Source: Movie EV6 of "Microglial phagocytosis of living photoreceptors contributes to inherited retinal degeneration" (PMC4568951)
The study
The authors use rd10 mice, a model of retinitis pigmentosa in which a Pde6b mutation makes rod photoreceptors degenerate, to study how immune cells in the retina interact with photoreceptors.

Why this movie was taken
It compares resident microglia with monocytes recruited from the circulation. It is a live confocal recording of an acutely isolated retinal explant, mounted photoreceptor side up, from an rd10, CX3CR1+/GFP, CCR2+/RFP mouse (P24 in the matching figure; live imaging overall used P21-24). Green is GFP (CX3CR1); cells with GFP but no RFP are resident microglia. Red is RFP (CCR2), marking monocytes; cells with both signals may look orange. Blue should be Hoechst 33342, labelling nuclei of the outer nuclear layer. The general method also adds propidium iodide, a nuclear dye excluded by viable cells; whether it contributes to red here is not stated. Single panel, maximum projections, one stack per minute, printed clock 0 to 22 min. No scale bar visible in the frames supplied.

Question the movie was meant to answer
How does each of the two cell types behave over time among the photoreceptors?

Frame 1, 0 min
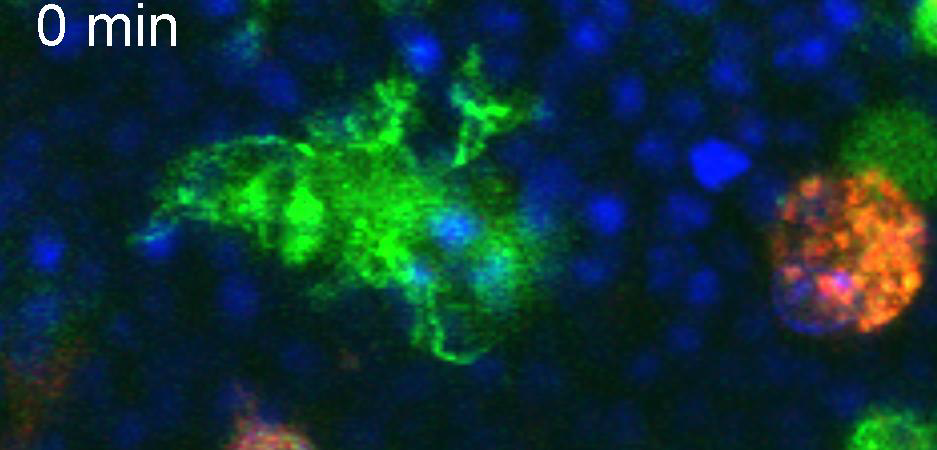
This retina is losing its rods, and two kinds of mononuclear phagocyte sit among the survivors. The Pde6b mutation impairs the phosphodiesterase that breaks down cGMP, and in rd10 mice rods die in large numbers around this age. In healthy retina, microglia live in the inner layers and survey with fine processes, leaving the outer nuclear layer almost empty of them; during degeneration they move in, and CCR2-expressing monocytes can enter from the blood. The recording tests whether the two probe and engulf photoreceptors alike.

At the start, a resident microglia (GFP without RFP) is already spread among the Hoechst-labelled photoreceptor nuclei, with a broad, ruffled body, stubby branches and thin curved processes, one looping like a possible phagocytic cup. This suggests an activated, mobile cell. Several nuclei overlap its body; one may be its own and others engulfed rods, but a maximum projection cannot separate inside from above or below.

The RFP- and GFP-positive cell, probably a monocyte, is round, granular and without processes. Hoechst outlines a large off-centre nucleus inside it, rimmed and with a few bright foci, so it is not visibly condensed. Its RFP-channel speckles may be vesicles or ingested material, and propidium iodide could add to them. A second RFP-positive cell, cut off by the field edge, bears a short pointed protrusion. An intensely stained, angular nucleus between the two main cells is about one and a half times as wide as its neighbours, so it is not obviously a shrunken dying rod. Motility and uptake cannot be judged yet.

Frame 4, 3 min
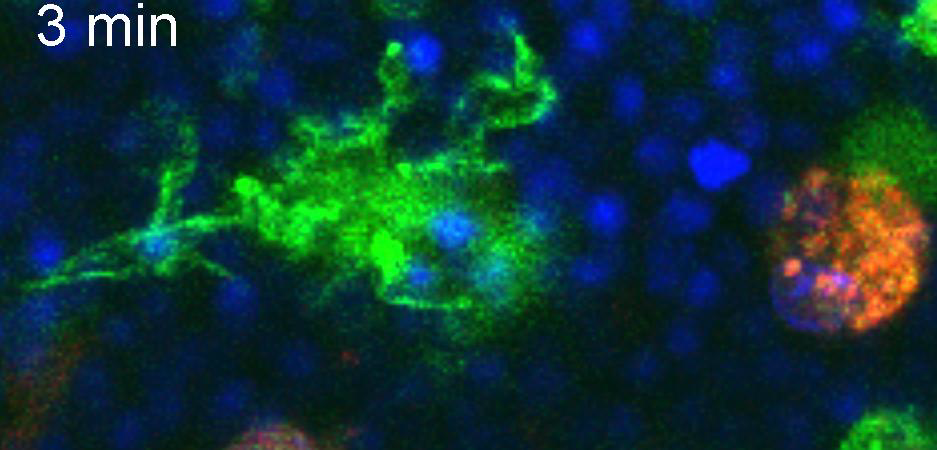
The resident microglia is probing the photoreceptor layer by rebuilding its processes within single minutes while its body stays anchored. On the side away from the monocyte, the curved veil gives way by 1 min to a slender process. It runs past one photoreceptor nucleus, reaches the next by 2 min, and branches around the first by 3 min. Elsewhere, two processes bend almost into a ring touching another nucleus at 2 min, then part by 3 min, leaving that nucleus in place: contact without visible uptake. Such speed fits actin-driven protrusion and retraction, probably sampling for signals such as ATP or exposed phosphatidylserine.

The loop I called a possible phagocytic cup swept into an arc and shortened without visibly capturing a nucleus, so it now looks more like a probing process. The nuclei overlapping the body hold their positions.

The round monocyte stays in place; only its granules shift slightly. The second RFP-positive cell, at the field edge, does move membrane: its pointed protrusion is present through 2 min and gone by 3 min. RFP-positive cells here are therefore not all inert. The large, intensely stained nucleus between the two main cells remains unapproached.

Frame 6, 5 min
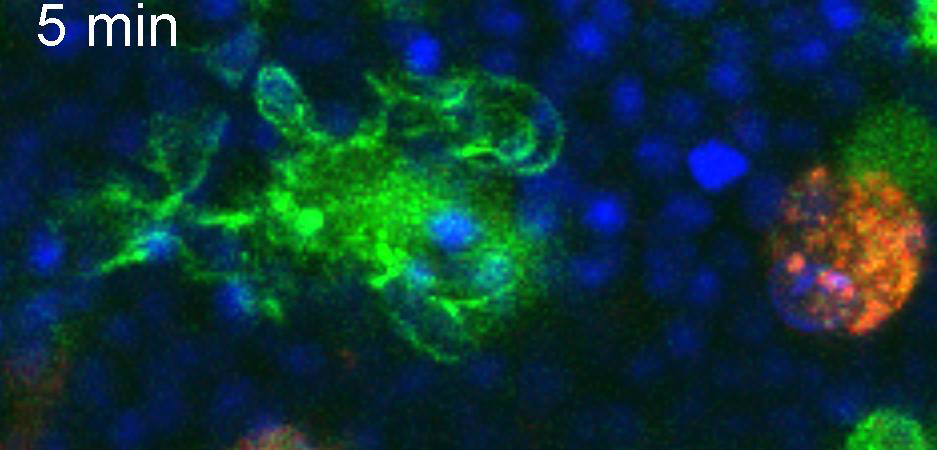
The resident microglia is now spreading its processes into thin, curved sheets, a shape suited to wrapping a target as well as touching it. On the side facing away from the neighbouring monocyte, a short process hooks over a faintly Hoechst-stained body at 4 min and forms a ring around it by 5 min. This is the best candidate so far for a phagocytic cup, but the projection cannot show whether it is sealed, and the body has not moved inward. Elsewhere, an arc broadens into a large veil with a smaller cup nested inside, and another thin-rimmed lamella balloons from the body's opposite edge. Local actin assembly probably pushes out these membranes.

The cell is also giving up contacts: the long process draws back from the farthest nucleus while a side branch reaches another, and a veil touches a brighter nucleus at 4 min, then leaves it in place.

The monocyte remains round and without processes, so the contrast in probing behaviour is growing.

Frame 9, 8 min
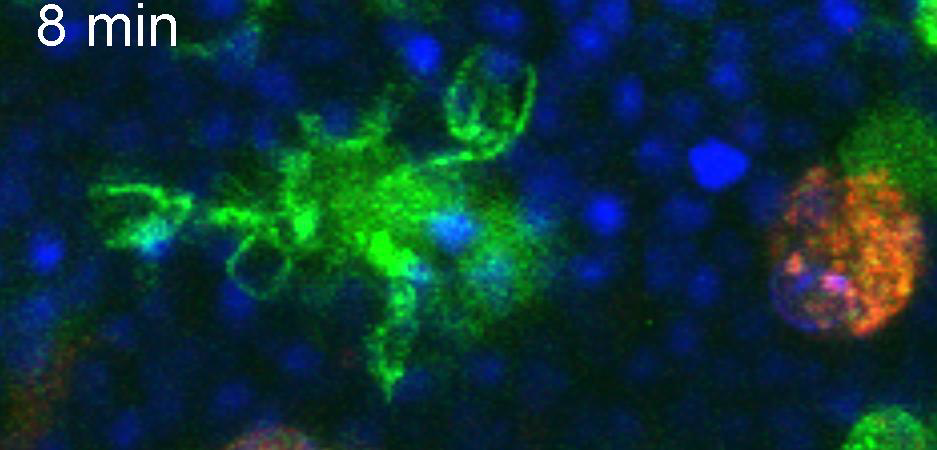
The resident microglia keeps making and dismantling cup-like membranes, and none visibly completes a meal. The best candidate cup, closed around a faintly Hoechst-stained body at 5 min, opens by 6 min, shrinks to a knob by 7 min and is nearly gone at 8 min. Faint staining remains at that site and no nucleus is seen moving toward the cell body, so this ring now looks more like transient wrapping than uptake.

The cell redeploys membrane elsewhere within a minute or two. The ballooned lamella curls into a small loop at 6 min, then becomes a straight process. The broad veil is replaced by a stalked, open cup at 8 min, when a new ring without obvious nuclear content also appears near the body. Away from the monocyte, one nucleus is contacted throughout and flanked by a fork at 8 min, perhaps reflecting stronger adhesion or recognition. Rapid actin turnover probably lets the cell test many targets and release most.

The monocyte still extends nothing.

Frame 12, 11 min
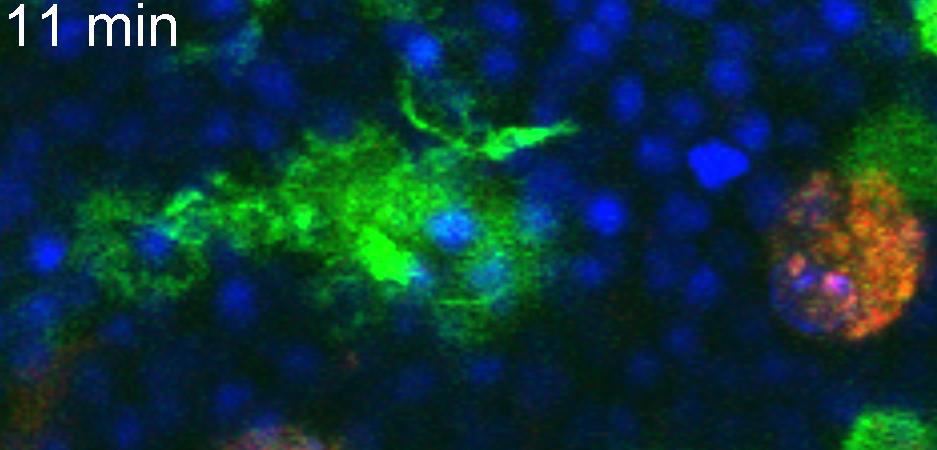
The resident microglia is pulling membrane in from one side while spreading it over a photoreceptor on another, so its probing is being redistributed rather than declining. The long process on its lower flank shortens to a stub by 9 min and is gone by 10 min, with only a faint strand curving there at 11 min. The GFP-rich mass at its base swells meanwhile, probably as retracted cytoplasm gathers there.

The stalked cup flattens into a broad veil at 9 min, folds at 10 min, then resolves into a thin curved strand and a thick pointed process by 11 min, with no nucleus carried inward. The ring without obvious nuclear content also disappears by 10 min, arguing against a stable phagosome.

The persistently contacted nucleus is ringed by small loops at 9 min and lies within a diffuse lamella at 11 min. This strengthens the case for sustained engagement, but the nucleus stays put, so uptake remains unproven. The round monocyte still shows no protrusions, and the large, intensely stained nucleus remains untouched.

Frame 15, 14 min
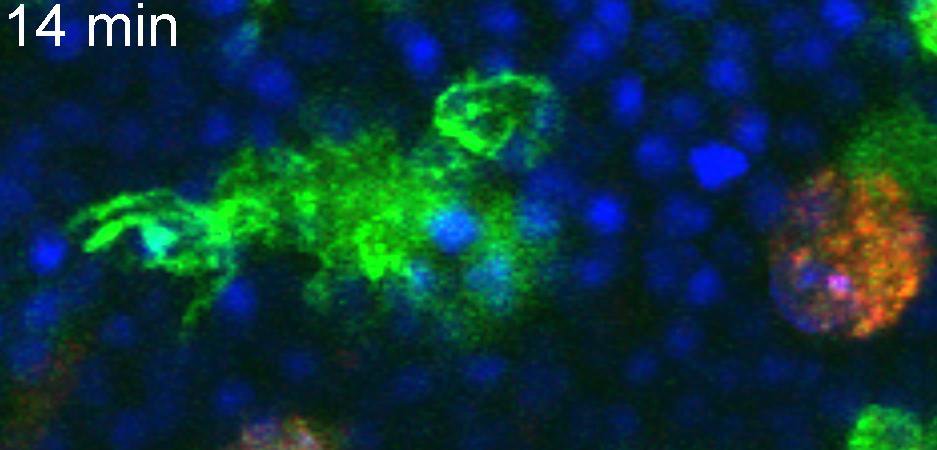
The resident microglia is now concentrating membrane on the photoreceptor it has contacted since early in the recording, in the strongest phagocytosis-like sequence so far. The diffuse lamella gathers against that nucleus by 12 min, while a long process shoots past it to a farther neighbour. By 13 min that process has drawn back into a thick mass, GFP over the nucleus has doubled, and membrane surrounds it. At 14 min GFP still overlies it strongly, beneath two arching arms. This probably reflects recognition followed by actin-driven wrapping. The nucleus does not move, however, and its own Hoechst signal does not rise, so its brighter look comes from the microglial membrane over it and gives no sign of condensation. Overlap in a projection cannot prove internalization.

On the side nearer the monocyte, the strand and pointed process become a cup at 12 min, then a rounded basket that tightens by 14 min, with no clear nucleus inside. On the lower flank a thin strand skirts the body at 12 min, juts out at 13 min and is gone by 14 min. The GFP-rich mass in the body disperses meanwhile, perhaps resupplying protrusions.

The round monocyte extends nothing, although the RFP-positive cell at the field edge pushes out a small spur at 13–14 min.

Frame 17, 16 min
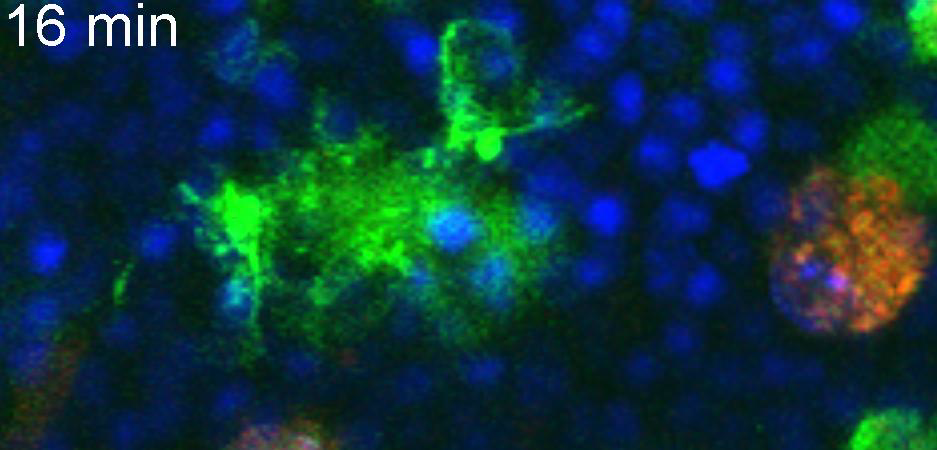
The resident microglia lets go of the photoreceptor it seemed closest to engulfing. By 15 min its membrane has drawn off most of that nucleus into a thick mass on the side toward the cell body, and at 16 min the nucleus sits bare and in place, with GFP over it almost back to background and its Hoechst signal unchanged. The sequence therefore reads as transient wrapping rather than uptake.

The withdrawn cytoplasm packs into a GFP-rich knot, from which a process extends along a neighbouring nucleus that now overlaps GFP. The cell touched this same nucleus at 4–7 min, so it is probably returning to a target it had already sampled rather than finding a new one. A small GFP-positive sliver farther out appears detached, though a thin or dim connection could be missed.

On the side nearer the monocyte, the basket divides into several small loops at 15 min. By 16 min one has lengthened into an arch around a faintly stained nucleus, while a straight process reaches outward beside it. The round monocyte remains without protrusions.

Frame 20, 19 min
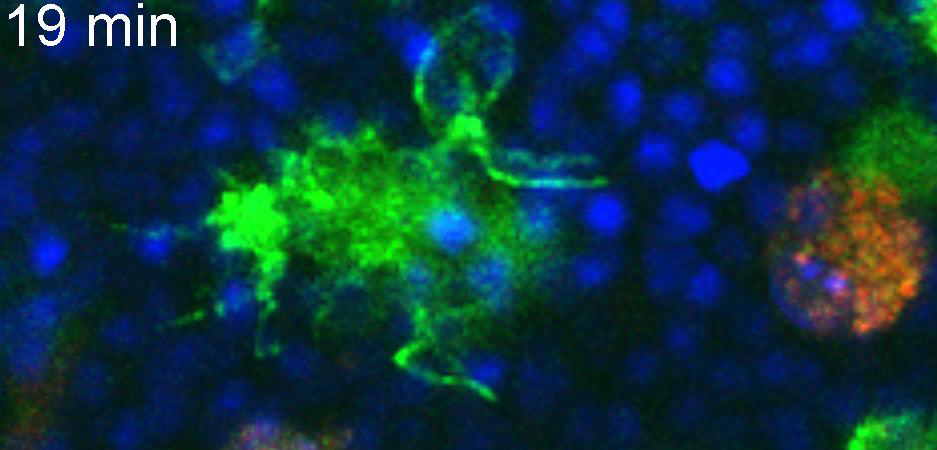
The resident microglia is probing on several fronts at once, and both its withdrawals and its releases prove reversible. On the side nearer the monocyte, the arch and straight process curl into a basket with a forked arm at 17 min, merge into an elongated loop at 18 min, then separate by 19 min into a wide ring around the faintly stained nucleus and two parallel strands reaching outward. The paired strands may be edges of one thin sheet. The loop comes closest to the large, intensely stained nucleus at 18 min but stops nearly two photoreceptor-nucleus widths short.

The lower flank, stripped of its long process by 10 min and showing only a brief strand since, sends out a new loop at 18 min that becomes a bent process reaching a nucleus by 19 min.

Away from the monocyte, membrane brackets the revisited nucleus at 18 min, then mostly withdraws, leaving it in place. The photoreceptor released by 16 min is touched again at 17 min, when processes lie along its edge; by 19 min only a fine strand crosses it. The “detached” sliver was probably part of such a dim process.

Local actin turnover probably drives this repeated sampling; uptake is still unproven. The monocyte stays round and extends nothing.

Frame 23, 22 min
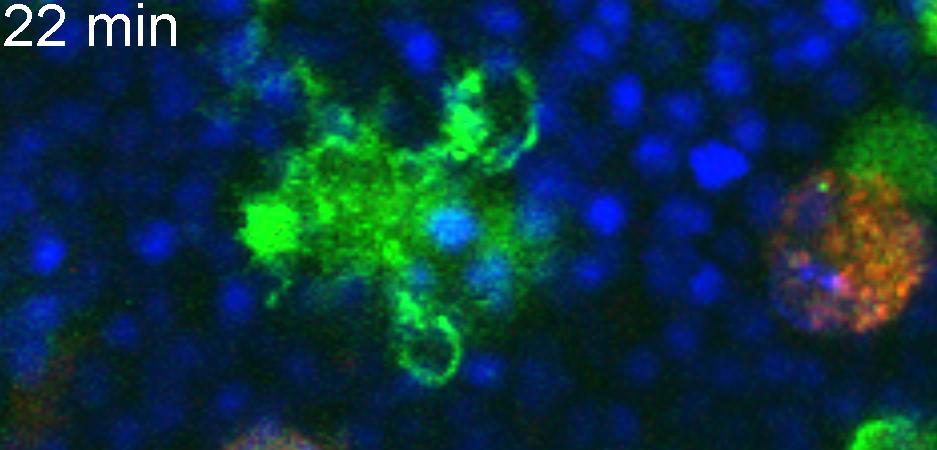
The resident microglia withdraws from the photoreceptors on the side away from the monocyte while probing continues elsewhere. There, its fine processes shorten to a stub, leaving nearby nuclei bare and in place, and the GFP-rich knot rounds up and shifts toward the body by about half a photoreceptor-nucleus width, probably as retracted cytoplasm collects.

The paired strands nearer the monocyte broaden into a veil at 20 min, supporting the single-sheet reading, then shrink away by 22 min. The ring beside them collapses by 21 min and a new loop forms within a minute. A double arch rises from another edge at 20 min, giving way to a process by 22 min. On the lower flank, a small ring and a short branch form at 20 min, a process lengthens past a nucleus at 21 min, and a larger ring without clear nuclear content replaces it by 22 min.

Across 22 min, the microglia made many contacts but no demonstrable capture. The monocyte stayed round and nearly immobile. Its large nucleus keeps its size and rim, which argues against overt death, but whether the cell is quiescent, already laden or stressed cannot be told from this one example.

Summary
In this degenerating retina, a resident microglia samples photoreceptors by continually rebuilding its membrane around an anchored body, probably through fast actin turnover. Between 0 and 3 min its ruffled edge gives way to slender processes that contact several nuclei. By 5 min it spreads veils and closes a ring around a faintly Hoechst-stained nucleus, but that ring is nearly gone by 8 min. At 9–14 min it concentrates membrane on one persistently contacted photoreceptor; by 16 min it has released that nucleus, in place and no brighter in Hoechst, and it touches it again briefly at 17 min. It also returns at 16–18 min to a neighbour it had sampled at 4–7 min. From 16 to 19 min it probes on several fronts, including a flank it had stripped by 10 min. By 22 min it has withdrawn from the side away from the monocyte, where cytoplasm collects in a GFP-rich knot, while new loops form elsewhere. Nuclei overlapping its body hold their positions throughout. The RFP- and GFP-positive cell, probably a monocyte, stays round and nearly immobile, shifting only its granules; its RFP-channel signal fades by over a third, probably from bleaching. A second RFP-positive cell at the field edge withdraws a short protrusion between 2 and 3 min and puts out a small spur at 13–14 min.

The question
The movie answers partly. The contrast is clear for the two well-viewed cells: the microglia remodels processes and cups every minute among photoreceptor nuclei (compare 0, 5, 11, 16 and 22 min), while the round monocyte extends nothing and barely moves. It is not absolute, because the RFP-positive cell at the edge makes small protrusions. Phagocytosis is not shown. The best candidates, the ring at 5 min and the wrapping at 12–14 min, both reverse (8 and 16 min), and no nucleus is carried inward. Two other recordings from this study show a nucleus wrapped and drawn to the microglial body in roughly 10 to 15 min, so this one was long enough to catch such an event. Contacts that only occasionally end in engulfment are also reported for rd10 microglia elsewhere (PMC4958518). Earlier uptake, or capture of small fragments, remains possible. One well-viewed cell of each type cannot establish population behaviour.

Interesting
1. The microglia forms rings without clear nuclear content (8, 20 and 22 min). They could be macropinocytic cups, or wrap unstained photoreceptor parts. Rapid turnover is certain; function is a guess. Test with fluorescent dextran, a rod membrane reporter, and actin or macropinocytosis inhibitors.

2. A large, angular, intensely Hoechst-stained nucleus stays uncontacted for 22 min, although a loop comes within about two photoreceptor-nucleus widths at 18 min, while ordinary-looking nuclei are repeatedly wrapped. It is wider than its neighbours, so it may be another cell type or a clump rather than a shrunken dying rod; or bright chromatin may simply not attract microglia. Confidence is low, as it could lie at another depth. Test with live annexin V or MFG-E8 labelling, rod and cone markers, and volumetric tracking.

3. The bright Hoechst foci in the monocyte lie inside one large rimmed nucleus, so they are probably chromocentres of its own DNA rather than ingested rods; RFP-channel signal overlapping one focus could be propidium iodide or overlying granules. Nearby GFP-positive cells without obvious RFP include round ones that hold position and one at the field edge that ruffles. They may not all be resident, because monocytes entering degenerating mouse retina can lose CCR2 and become microglia-like (PMC13317638). Confidence is moderate for the nucleus and low for the lineage. Test with three-dimensional imaging, a far-red viability dye and permanent lineage tracing.

